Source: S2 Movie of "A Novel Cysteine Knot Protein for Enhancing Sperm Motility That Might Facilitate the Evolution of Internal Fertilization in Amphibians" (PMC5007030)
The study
The authors identify a protein from the egg jelly, the outermost egg coat, of the internally fertilizing newt Cynops pyrrhogaster, and test how synthetic peptides from it affect the sperm of several amphibians.

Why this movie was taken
It shows sperm in whole egg jelly extract (JE), for comparison with sperm given a synthetic peptide in another movie. Sperm came from the vas deferens of C. pyrrhogaster; no genetic change is mentioned. There is one greyscale panel, with no fluorescent marker. The long, curved bright filaments on the dark background are sperm. The paper describes the tail of this species as a stiff axial rod with an undulating membrane, which contains the axoneme, attached along one side; these parts are not labelled in the frames. The methods give a phase-contrast microscope with a 10x or 20x objective, a digital high-speed camera and room temperature, although the frames look like dark field. There are 363 frames; frame interval, time after mixing and scale are not stated.

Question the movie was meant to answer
What do the sperm do in egg jelly extract: does any part of the cell move, and does the cell change position, and how?

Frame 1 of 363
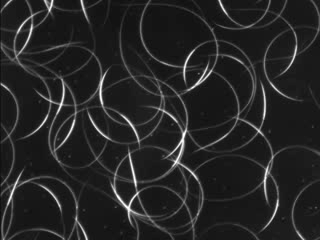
These are sperm of an internally fertilizing newt, each a very long cell. The thick, strongly scattering, tapered segment is probably the head with its condensed chromatin, and the thinner, fainter part that continues from it is the tail. In this species a stiff axial rod supports the tail, and the motor is the axoneme, carried in an undulating membrane along one side of the rod; undulation of that membrane is held to drive forward swimming [PMC4200841]. Sperm stored by the female are quiescent and start to move only when they meet the jelly around an ovulated egg: the outer jelly carries a motility-initiating protein, and a sheet over it triggers the acrosome reaction [PMC4200841]. The extract tests that switch without the intact gel: does the membrane start beating, and does beating carry the cell anywhere?

At this moment the sperm are dispersed but overlapping, and most hold smooth arcs or nearly closed rings, with no sharp kinks. That even curvature fits an elastic rod setting the cell's shape, and a wave along such a bent body could drive it around a circle rather than straight ahead. No membrane ripples are resolved along the tails, but one frame cannot separate resting cells from beating ones, so motility is still open.

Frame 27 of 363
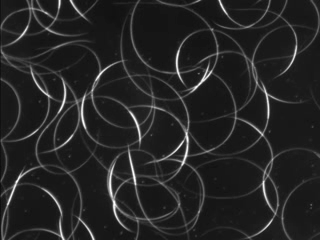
Many of these sperm are already swimming, so the axoneme in the undulating membrane is probably beating in the extract. Near the middle of the field, several cells slide head-first along their own arcs: the tapered tip advances steadily and the fainter tail follows nearly the same curve. In these cells curvature changes little, which fits the idea that the axial rod sets the shape while propulsion acts along it, turning forward thrust into travel around a circle. Flow is an unlikely cause, because neighbouring cells advance in different directions while others, and the debris, stay put.

Other cells deform instead of travelling. In the middle of the field and in a ring at the upper centre, the head tip hardly moves while the rest of the head swings outward, so the body is probably pushed from behind against a tip that drags or sticks.

The response is uneven. One nearly straight head in the lower centre and several cells at the upper right barely move. They could be inactive, or beating while stuck to the glass; position alone cannot tell. The membrane wave itself is still not resolved, so its activity is inferred from the travel. Without a before-extract view, these frames cannot show that the jelly started the swimming.

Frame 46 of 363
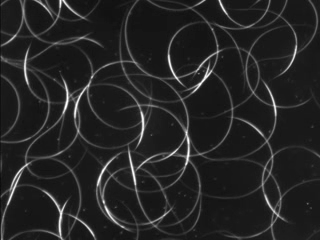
The sperm keep driving themselves along their own arcs, at a slow, steady pace with no visible pauses or reversals. At the upper left, one tapered tip moves ahead by about half a head length and its tail follows nearly the same curve. Other cells do the same in different directions, as expected from self-generated thrust along a body curved by its rod.

Elsewhere the bowing continues: in the middle of the field and in the ring at the upper centre, the tip hardly advances while the rest of the head swings farther outward, and the upper ring widens. Probably the tip drags on or sticks to the glass while the tail keeps pushing, so thrust turns or bows the body instead of carrying it forward.

The straight head in the lower centre and several upper-right cells still hold their places. Membrane waves remain unresolved, so whether these cells are beating is unknown.

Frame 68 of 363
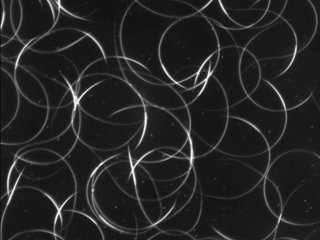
The sperm keep generating thrust, and what it does seems to depend on whether the head tip is free. Two cells, at upper left and just above the middle, still slide tip-first along their arcs with the tail following. In the left-centre cell the head curls ahead across its neighbours at a steady pace.

Where the tip stays put, the body bows instead. The upper-central ring widens further, and the right-hand cell, whose tip holds its place, pushes its head gradually outward. At left-centre another tip-held head swings sideways while the S-bend in its tail shifts. Probably the membrane keeps pushing from behind and loads the body like a bent spring. The rod therefore resists bending but does not fix curvature.

The straight lower-central head and the outer upper-right ring remain still. A beaded stretch in the lower-central ring lies where two tails run side by side, so their overlap, more than membrane ripples, probably makes the beads; beating remains inferred.

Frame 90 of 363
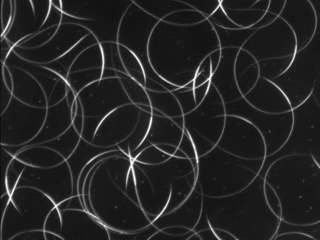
The sperm that are free at the tip keep pushing themselves head-first at a steady pace, and attachment now looks reversible. In the middle of the field, one tapered head advances by more than half its length along its arc and its tail follows. The two heads above it also move forward, and a head near the lower edge advances in nearly the opposite direction, which argues against flow. At left-centre, the tip I called held now travels outward, so it was probably only sticking or dragging for a while.

Other tips stay put. The central cell and the right-hand cell bow outward behind theirs, and the upper-central ring widens again, as expected if the membrane keeps loading the rod. Passive unbending of the rod could also widen a ring, but cannot explain sustained head-first travel.

The straight lower-central head and outer upper-right ring remain still while other cells slide past the former. Membrane waves are still unresolved.

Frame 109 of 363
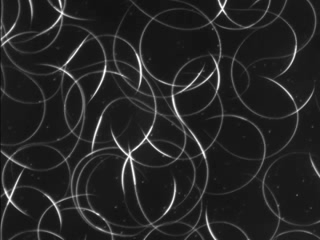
The free sperm keep swimming head-first, probably driven by the membrane beat they carry with them. In the middle of the field, one head slides down until its front lies against or over the held central head; the long S now seen there is two overlapping cells, not one sharply bent sperm. Just below, two other tips advance the opposite way along their arcs, again arguing against flow.

Held cells keep deforming. The central and right-hand heads bow farther outward behind nearly stationary tips, and the upper-central ring widens again. At upper left, a straight head pivots about one end while the adjoining part of its body swings and loses curvature. Adhesion at the tip with thrust from behind would explain this, although elastic recoil of the rod could contribute.

The straight lower-central head and outer upper-right ring stay still even as neighbours cross or move past them. Membrane waves remain unresolved, so whether these cells beat is still unknown.

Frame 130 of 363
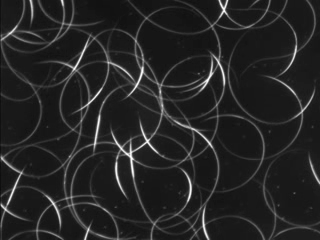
Sperm thrust is still split between travel and bending, and one cell long listed as still now seems to move. The straight lower-central head shifts lengthwise, tip first, by a small fraction of its length, and its junction with the tail shifts the same way. It was therefore probably not inert: its axoneme may have been beating against adhesion that has loosened, or may have only now started.

In the upper middle, two free heads advance along their arcs with their tails following. The sperm lying against the held central head slides across it, its tip emerging on the far side, while the held head is turned and bowed farther. Contact may add to that bending.

Within the lower-central ring, another head bows strongly into a hook while its tip moves little, so thrust from behind probably exceeds what the rod can resist at a dragging tip. The right-hand head also bows farther and the upper-central ring widens again. The outer upper-right ring stays still. Membrane waves remain unresolved.

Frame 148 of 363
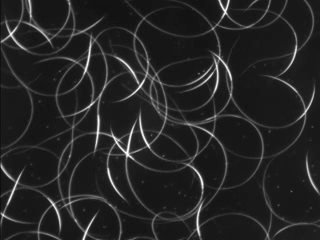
The straight lower-central sperm is now clearly swimming, so its long immobility was not a loss of motor capacity. Its head advances tip-first by about half its length while turning, and its tail follows into a broad arc. Most likely adhesion gave way and let existing thrust become travel, although a late start of beating remains possible. At left-centre and upper middle, other free heads also keep advancing along their arcs.

Held cells still convert thrust into bending. The hooked head in the lower-central ring is pushed farther outward, its crescent-shaped neighbour bows the opposite way behind a nearly fixed tip, and the upper-left straight head pivots and becomes curved. That gain in curvature is hard to explain by elastic recoil of the rod alone and favours active loading from behind.

In the middle of the field, two overlapping tails separate, and one keeps small bright nodes. These could be membrane ripples, but no travelling wave can be followed. The outer upper-right head remains still.

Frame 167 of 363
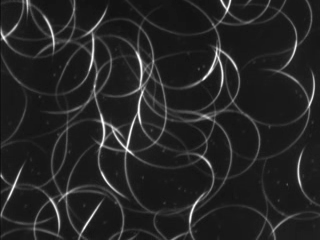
Free sperm keep driving themselves head-first. In the middle of the field one head advances nearly half its length, its tip coming up to the heads above while its tail follows. In the last few frames the stage starts to carry the whole field, debris included, but this head moves several times farther, so that shift cannot explain its travel.

Travel still gives way to bending when a tip is stopped. The left-centre head that advanced earlier and then held its tip now bows sideways behind it, and the crescent below it and the lower-central hook bow farther. This supports reversible sticking or drag, with the membrane probably still pushing from behind.

At upper right of centre, one head moves tip-first toward two bowed heads whose tips meet there and swings across the gap onto a neighbour that points the opposite way and hardly moves, until the two overlap. Contact could gather these cells, but crossing at different depths would look similar.

The outer upper-right head shifts only with the debris, so it remains still. No travelling membrane wave can be followed.

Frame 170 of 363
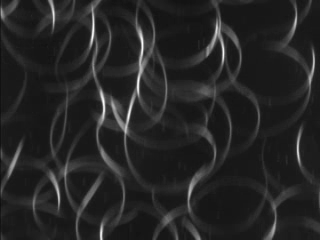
The stage, not the sperm, makes almost all of the displacement over this short interval: swimming cells, tip-held cells and loose debris are all carried together in the same direction, by more than half a head length. The rings, S-shaped overlaps and the overlapping heads at upper right of centre keep their arrangement, so this is no burst of swimming. Flow fits less well, since it should bend or sweep loose cells while leaving anchored ones behind.

The broadened, fainter bodies are smeared by this motion where they lie across it, while segments lying along it stay sharp, so the broadening is not evidence of membrane beating. Because the field moves along one axis only, sideways bending can still be read: the lower-central hook shifts outward by less than a tenth of a head length, as expected if its slow bowing simply continues. Travel along the direction of the shift cannot be separated out, and the shift does not test whether the held tips are stuck. More sperm are coming into view at the lower edge, and travel must now be judged relative to neighbours and debris.

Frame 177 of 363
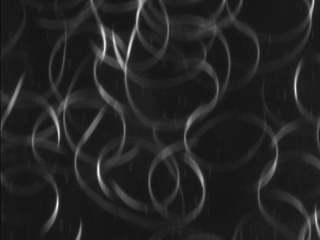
The sperm are still being carried by the stage, so most of this displacement says nothing about their swimming. Tip-held cells, free cells and debris all shift together while their loops and crossings stay nearly intact. Bodies lying across the shift sharpen whenever it slows and smear again when it resumes, which confirms that the broadening is not a membrane beat.

Relative to neighbours, slow bending continues. In the S-shaped overlap near the middle, both bends bow outward in opposite directions, each by about a tenth of a head length, so the two overlapping cells deform at much the same slow pace. The curved head near the right margin also bows a little. This fits the slow bending already seen there, probably from continued thrust against dragging tips, although sliding between the two overlapping cells could contribute to the S.

The sperm coming into view at the lower edge hold the same smooth arcs and rings, as expected if the axial rod sets the resting shape across the population. Whether they swim cannot be judged until the field stops moving.

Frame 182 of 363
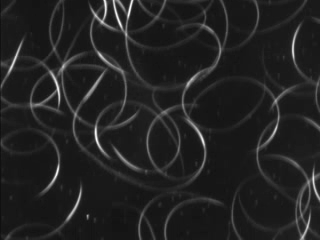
The sperm are still being carried by the stage, now in steps, so almost all of this displacement is not swimming. Free cells, tip-held cells and loose specks shift together, and the loops and crossings keep their arrangement.

Beneath that shared shift, some bodies are slowly deforming. The S-shaped overlap deepens as its two bends bow outward on opposite sides by similar small amounts, and the short curved head near the right margin bows a little around a tip that stays in register with its neighbours. Both fit continued thrust loading the axial rod against a dragging tip, though for the S, sliding between the overlapping cells remains possible.

When the stage slows, the tails appear as smooth, thin lines without ripples. That does not show the axoneme is idle: the membrane wave may be too fast, faint or fine to resolve here. Newly exposed sperm at the lower edge also hold smooth arcs, but their motility cannot yet be judged.

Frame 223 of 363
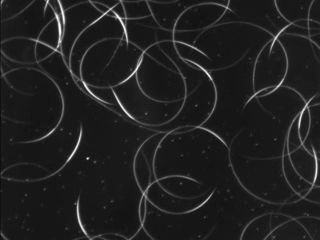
With the stage now at rest, the sperm's own movement can be read again, and they have kept both swimming and bending. Judged against the debris, the long arc at far left and one at right each advance tip-first by about half a head length. In the upper left, a curved head slides past a straight one that also moves forward.

Held cells are again loaded from behind. At left-centre, one head swings around a tip that keeps its place, while its two neighbours bow outward behind tips that barely move. In the former S, the lower cell bows farther behind its tip as an overlying head slides forward, so sliding between cells did contribute to that shape.

The newly exposed sperm are motile too: two lower-central tips creep forward, and a lower-left head pivots. Motility is therefore widespread in the extract, although the curved head just above that one stays still. Bright nodes appear where tails cross heads, but no travelling membrane wave can be followed.

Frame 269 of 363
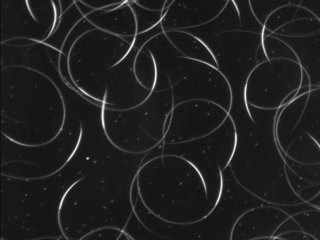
The sperm keep driving themselves head-first, and many now advance and bend at once, so my split between free and held tips was too sharp. The upper-left head curls downward by most of its length. The upper head in the lower-central group turns through about half a right angle as its tip advances, and the lower-left head I saw pivoting now moves tip-first into an arc. Partial drag at the tip, with the undulating membrane probably pushing from behind, would give this mix.

Other tips hardly move. The left-centre head swings around its tip, and the former S's lower cell bows farther behind its own.

Some cells circle clockwise and others anticlockwise, so each cell's own curvature, not flow, sets its path; which side lies against the glass may decide the sense. The curved left-hand head stays still, although the tail behind it shifts slightly sideways, so that cell may not be inert. No travelling membrane wave can be followed.

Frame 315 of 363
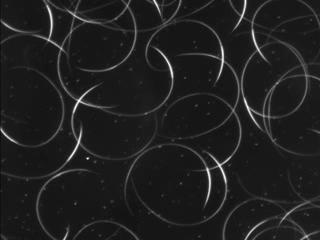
The sperm keep swimming, and the free tail ends now show that whole cells travel lengthwise instead of merely bending. In the lower-central ring, the tip advances clockwise while the tail's far end draws forward along the same arc. The cell above it with a small tail loop does the same. The axoneme in the undulating membrane is probably pushing each cell around the circle its rod imposes.

Beside that ring, one head slides anticlockwise while another turns across it tip-first, again ruling out flow. The upper-left head also continues along its arc at a steady pace.

Where tips hold, bodies still bow: the left-centre head swings widely behind an almost fixed tip, as does the lower cell of the former S. The curved left-hand head stays still.

Heads dim as they turn sideways, probably because scattering depends on orientation, so this is no sign of an acrosome reaction. The membrane wave itself remains unresolved.

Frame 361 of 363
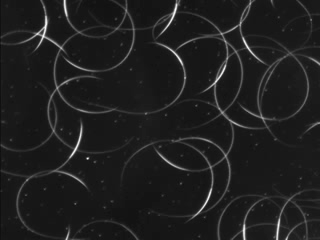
The sperm are still being driven from behind, and cells with held heads now show this most clearly. At left-centre the tip scarcely moves, yet the tail's far end draws forward along its arc and the head bows widely outward. The tail is probably feeding body length toward a dragging tip, which elastic recoil alone would hardly do. My earlier inference needs limiting: an advancing tail end does not by itself show that the whole cell travels. The cell at right likewise swings its head and ring sideways around a nearly fixed tip, and the lower cell of the former S bows farther.

Where both ends advance, the cell truly travels. In the lower-central group, one cell circles clockwise and its overlapping neighbour anticlockwise, each slowly and steadily with its tail following. The curved left-hand head, long still, creeps tip-first by about an eighth of its length early in this interval and then stops, while its tail shifts sideways. It was therefore probably not inert: adhesion may have slipped briefly, although contact with the neighbour crossing it could also have nudged it.

So sperm in the extract both circle and bow, probably powered by the undulating membrane, whose wave remains unresolved. Without untreated sperm, the movie cannot show that the jelly started this.

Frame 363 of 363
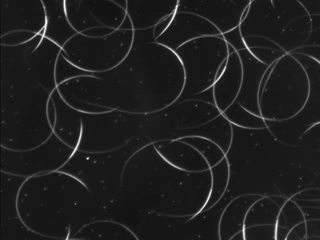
The sperm are still bending as the recording ends, with no visible arrest. In the lower-central group the anticlockwise cell's ring shifts slightly outward, while the clockwise cell's tip moves too little over this interval to be read. At right, the loop behind an almost fixed tip bows a little farther outward, and the left-centre ring widens slightly behind its own held tip. The debris and the curved left-hand head keep their places, so these small displacements belong to the cells and not to stage drift or flow.

These shifts continue in the direction already seen, which fits continued thrust, probably from the axoneme in the undulating membrane, with the axial rod's curvature turning it into circling or, where a tip drags, into bowing. This is too short an interval to judge any change in speed. No membrane wave can be followed even now, so its beating remains an inference, and how many of the still cells are inactive and how many are stuck is unsettled.

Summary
Newt sperm pair an elastic axial rod with a motor, the axoneme, carried in the undulating membrane. In this jelly extract many cells already swim by frame 27, head-first along their own arcs with tails following, probably because membrane beating pushes a body that the rod holds curved. Where a tip drags or sticks, the same thrust seems to bow or swing the body instead (frames 1–167). The two states intergrade and can switch: a straight lower-central head stays still through frame 109, shifts by 130 and swims by 148. The stage carries the whole field from about frame 163 to 206, so that displacement is not swimming, but slow bowing continues beneath it. With the field at rest, newly exposed cells also swim and bow (207–315), some clockwise and others anticlockwise. By frame 361 one tail has drawn forward while its head tip stays nearly fixed and the head bows, which favours active loading over recoil. A left-hand head, still from 223 to about 312, then creeps tip-first by about an eighth of its length and stops by about 340. Bending continues to frame 363. Times are frame numbers because the interval is not stated.

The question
Partly answered. Many sperm change position, advancing slowly and steadily head-first along curved paths (frames 1–167 and 207–361); opposite directions beside stationary debris rule out flow or stage drift as the cause. Others bend, pivot or bow around a nearly fixed tip, and a few do not visibly move. Which part generates the force is not shown: no travelling membrane wave can be followed in any frame, so beating is inferred, and still cells could be inactive or stuck. In the paper's movie of sperm in the P3 peptide (S1), cells also circle, but there a tail can carry regular ripples, about a tenth of a head length apart, that shift from frame to frame; tails examined in the same way here stay smooth. Ripples of that size could therefore probably have been seen if slow, so the wave in extract may be too fast for the exposure, smaller, or lost to different imaging conditions. Without untreated sperm or the time of mixing, the movie cannot show that the extract started motility.

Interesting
1. Tips appear to hold reversibly while the body bows (frames 1–167, 361). Jelly components might promote adhesion, or glass might simply stick; in intact jelly, bowing could store force for penetration. Confidence is high for bowing, low for its cause or use. Compare coated and uncoated glass, with and without extract, and film sperm inside jelly.

2. Neighbouring cells circle in opposite senses (269–361). Perhaps a cell's sense depends on which side faces the glass, or on fixed differences between cells. Confidence is high that both senses occur, low for the reason. Track single cells in 3D, through flips and away from surfaces.

3. Responses are uneven: one cell begins travelling late (109–148), another creeps briefly and stops (about 312–340), and an outer upper-right head never moves while in view (1–167). This could reflect variable activation, maturity, damage or adhesion. Confidence is high for the differences, low for the explanation. Combine high-speed imaging of the membrane with viability and calcium dyes, recording from before extract is added.

